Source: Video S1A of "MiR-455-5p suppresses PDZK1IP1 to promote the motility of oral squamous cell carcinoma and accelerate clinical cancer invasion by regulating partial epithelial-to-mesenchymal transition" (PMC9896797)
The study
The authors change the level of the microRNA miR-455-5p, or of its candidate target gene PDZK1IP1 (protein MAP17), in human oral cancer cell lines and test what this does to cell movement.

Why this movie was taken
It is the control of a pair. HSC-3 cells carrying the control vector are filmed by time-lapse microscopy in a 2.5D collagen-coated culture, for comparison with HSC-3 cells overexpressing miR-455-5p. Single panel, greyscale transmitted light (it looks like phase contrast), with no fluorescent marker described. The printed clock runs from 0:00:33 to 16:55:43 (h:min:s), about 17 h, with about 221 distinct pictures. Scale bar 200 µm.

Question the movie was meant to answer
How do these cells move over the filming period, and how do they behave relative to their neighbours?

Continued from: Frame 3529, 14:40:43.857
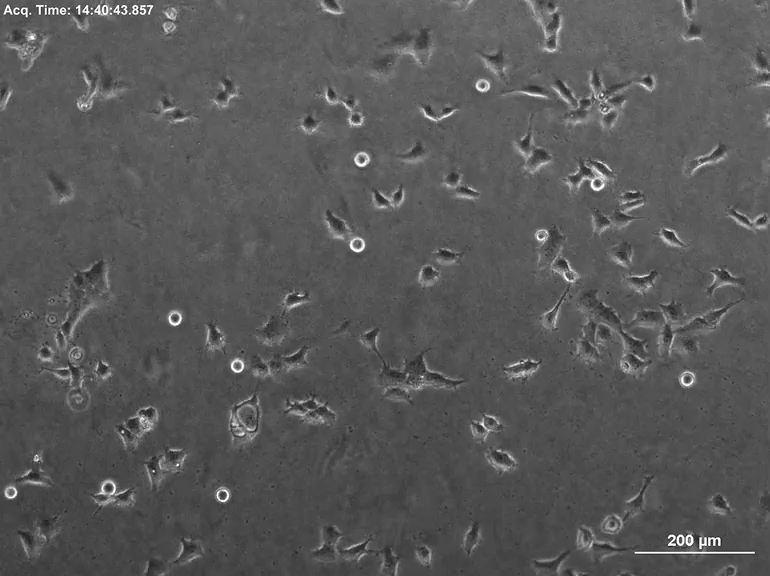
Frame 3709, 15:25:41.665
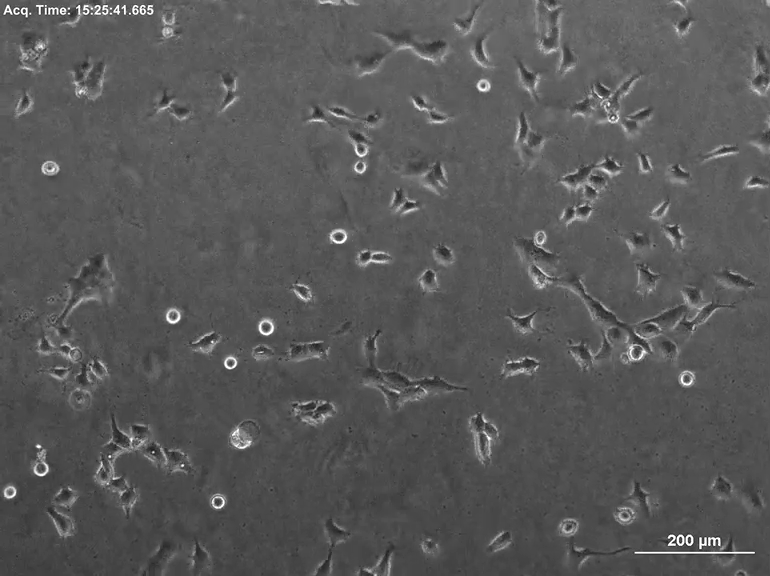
The HSC-3 mitotic wave is now producing daughters, confirming that most of the rounding near the upper centre led to division. Of the three cells there, one split by 14:55 and its daughters are elongating side by side; another turned oval by 15:10 and split by 15:15. The third flattened again by about 14:50 with no visible split, so rounding alone does not prove mitosis. Another round cell, inside the small right-hand group, split by 14:55 and its daughters flattened among their neighbours. Entry into mitosis probably continues: a spread cell left of the central strand rounded between 15:00 and 15:10, and others have since followed. The vacuole-bearing cell also rounded by 15:10, so mitosis or decline is possible.

Contacts are forming again. The remaining column right of centre met the right-hand patch by about 15:00, and the joined cells drew into a taut strand of nearly 300 µm, while a spindle cell lost its long process to that column by 14:55. The dispersed lower-left cells gathered into an arc by 15:10, so their earlier separation was reversible.

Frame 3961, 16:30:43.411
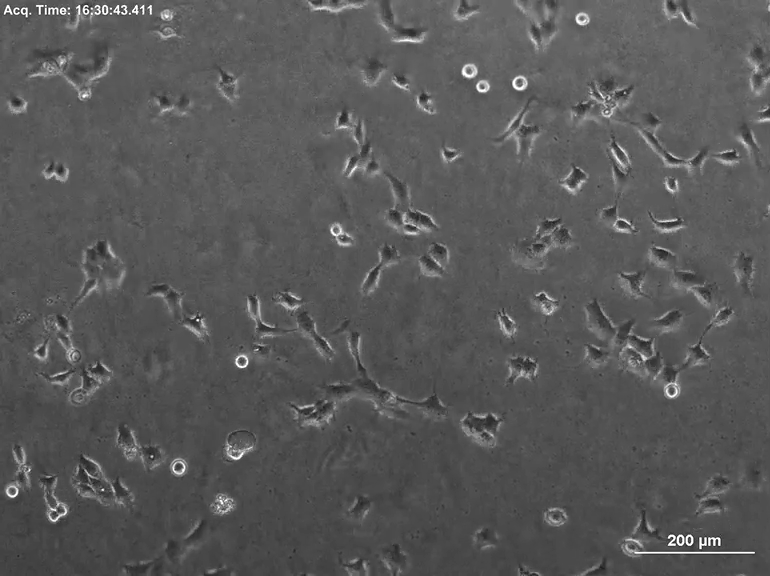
The HSC-3 strand right of centre could not hold its own tension: its narrow link broke between 15:35 and 15:45, and the halves pulled back into separate groups. A cell of the upper half then stretched out and came free by 16:30.

Meanwhile, many cells finished mitosis on an ordinary schedule, about 45 to 65 minutes after rounding. Two left of centre split by 15:45 and 15:55, and one pair's daughters respread by 16:20 into a chain near the central strand. A far-left cell and another above the centre split by 16:20, while the round cell in the right-hand patch split by 15:35 and its daughters flattened there. Prolonged rounding could end differently: at lower left, a cell round since about 6:30 became beaded by about 16:05, fitting apoptosis after a long arrest or failed attachment.

New contacts offset the losses: the central strand met the compact cluster at its left, and upper-right cells aligned into a chain by 16:30. Two upper-centre cells rounded by 16:05, probably entering mitosis, beside one already round since about 14:00. The vacuole-bearing cell remains undivided, its large vacuole now displacing the cell body to one side.

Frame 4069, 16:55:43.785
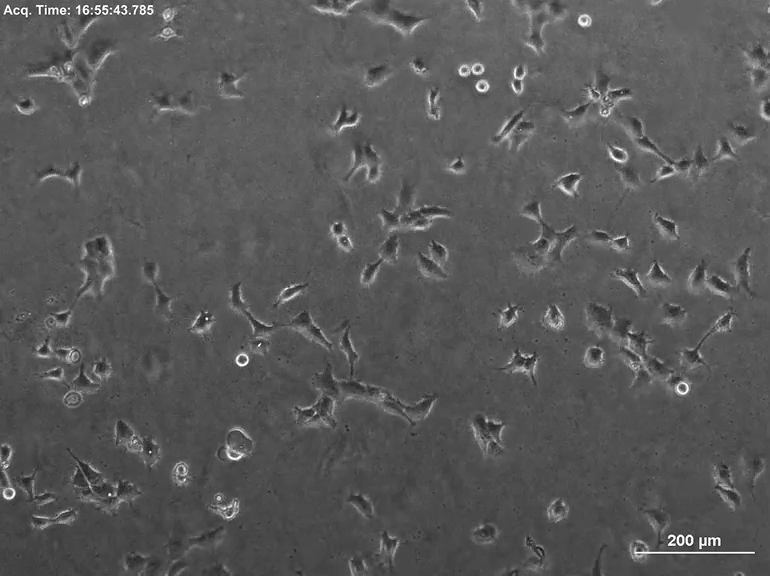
The HSC-3 cells end the recording as they have behaved throughout: crawling individually, dividing often and holding neighbours for limited periods. The upper-centre rounding was largely mitotic: the two cells that rounded around 16:05 split by 16:45 and 16:50, about 45 minutes later, while their neighbour, round since about 14:00, has still not divided. At lower left, bright young daughters flattened side by side. A far-left pair stretched apart to roughly 65 µm but still touches through thin processes, probably an adhesive contact under traction.

Near the upper-right strand, a small cell that had rounded by 16:35 elongated again and touched the strand by 16:45, so rounding can also be brief retraction without division. Meanwhile, a pair drew away from the column below, whose process thinned and lost contact, and cells aligned above the right-hand patch by 16:40 were separate by 16:50. One cell left that patch and rounded. The central strand held, so these control cells show changeable rather than absent cohesion.

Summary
HSC-3 carcinoma cells crawl on collagen by probably combining actin-driven protrusion, integrin grip and actomyosin contraction, while adhesions to neighbours resist separation. They began sparse, singly or in small clusters (0:00), and were dispersing and regrouping by 1:30. Chains formed from encounters and from daughters respreading in contact. Most broke within hours, but some bore tension: the central strand's thin waist held for more than two hours before failing between 11:30 and 11:40, and the core of the upper-right strand stayed joined from about 6:00 until an end cell rounded up and left after 12:20. A later strand of nearly 300 µm, right of centre, formed by about 15:25 and broke between 15:35 and 15:45.

Mitosis ran throughout. Cells typically split about 40 to 65 minutes after rounding and then respread, with a further rise in rounding after 14:00. Rounding pulled some cells out of groups, as in the left wedge by 10:40, while daughters enlarged others. A few round cells became beaded, probably by apoptosis (by 7:15, after 10:50, and by 16:05). By 16:55 automatic counts of cell bodies had risen roughly 1.7-fold, mainly through division, though cells could also have entered from outside, and strands persisted among single cells.

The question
These cells move mostly as individuals that change heading often, with occasional steady runs, such as about 90 µm between 5:10 and 6:25. Automatic tracking, which includes stationary round cells and loses some crowded ones, gives a median net shift of about 17 µm per hour along a path of about 32 µm, so much of the movement doubles back; successive 15-minute steps keep only weak directional memory. They repeatedly join, pull on and leave neighbours; some pairs and strands move together, but no lasting collective sheet forms. The frames at 5:10 (scattered groups), 10:05 (strands under tension), 13:40 (regrouping) and 16:55 (chains beside single cells) show this.

The movie answers the descriptive question fairly well, although junctions are unlabelled. Additional file 3 of the paper, probably the partner recording, gives a similar 19 µm per hour when tracked the same way, but one field each with unconfirmed labels cannot show or exclude an effect of miR-455-5p, and nothing here reports PDZK1IP1.

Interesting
First, time spent round varied greatly. Most cells divided in about 40 to 65 minutes, but others took nearly three hours (split by 9:20), nearly four (by 6:25) or about six (two bodies by 13:10), and one stayed round from about 6:30 before becoming beaded by 16:05. This could reflect mitotic checkpoint delay, poor attachment or imaging stress; strong light prolongs mitosis in fluorescence imaging of human cells [PMC10620154], though this movie uses transmitted light. I am confident of the variation, not its cause. Histone and tubulin reporters, with light-dose controls, would test it.

Second, round cells towed by elongated partners sometimes divided while attached (12:30 to 12:40, and by 13:25). Retained cadherin contacts or retraction fibres could allow this. The towing is fairly convincing; the mechanism is a guess. E-cadherin and membrane imaging, with cadherin blocking, would distinguish them.

Third, one cell at lower left carried several rounded bodies from the first frame. Its main body grew from about 10 µm at 0:00 to about 25 µm by 7:00, and after the cell rounded at 15:10 a swollen vacuole displaced the cell body (16:55). Slow growth of several bodies favours vacuole swelling, perhaps macropinocytic, over an engulfed cell (entosis), but does not exclude it. Dextran uptake, mixed-colour cultures and LAMP1 staining would tell.

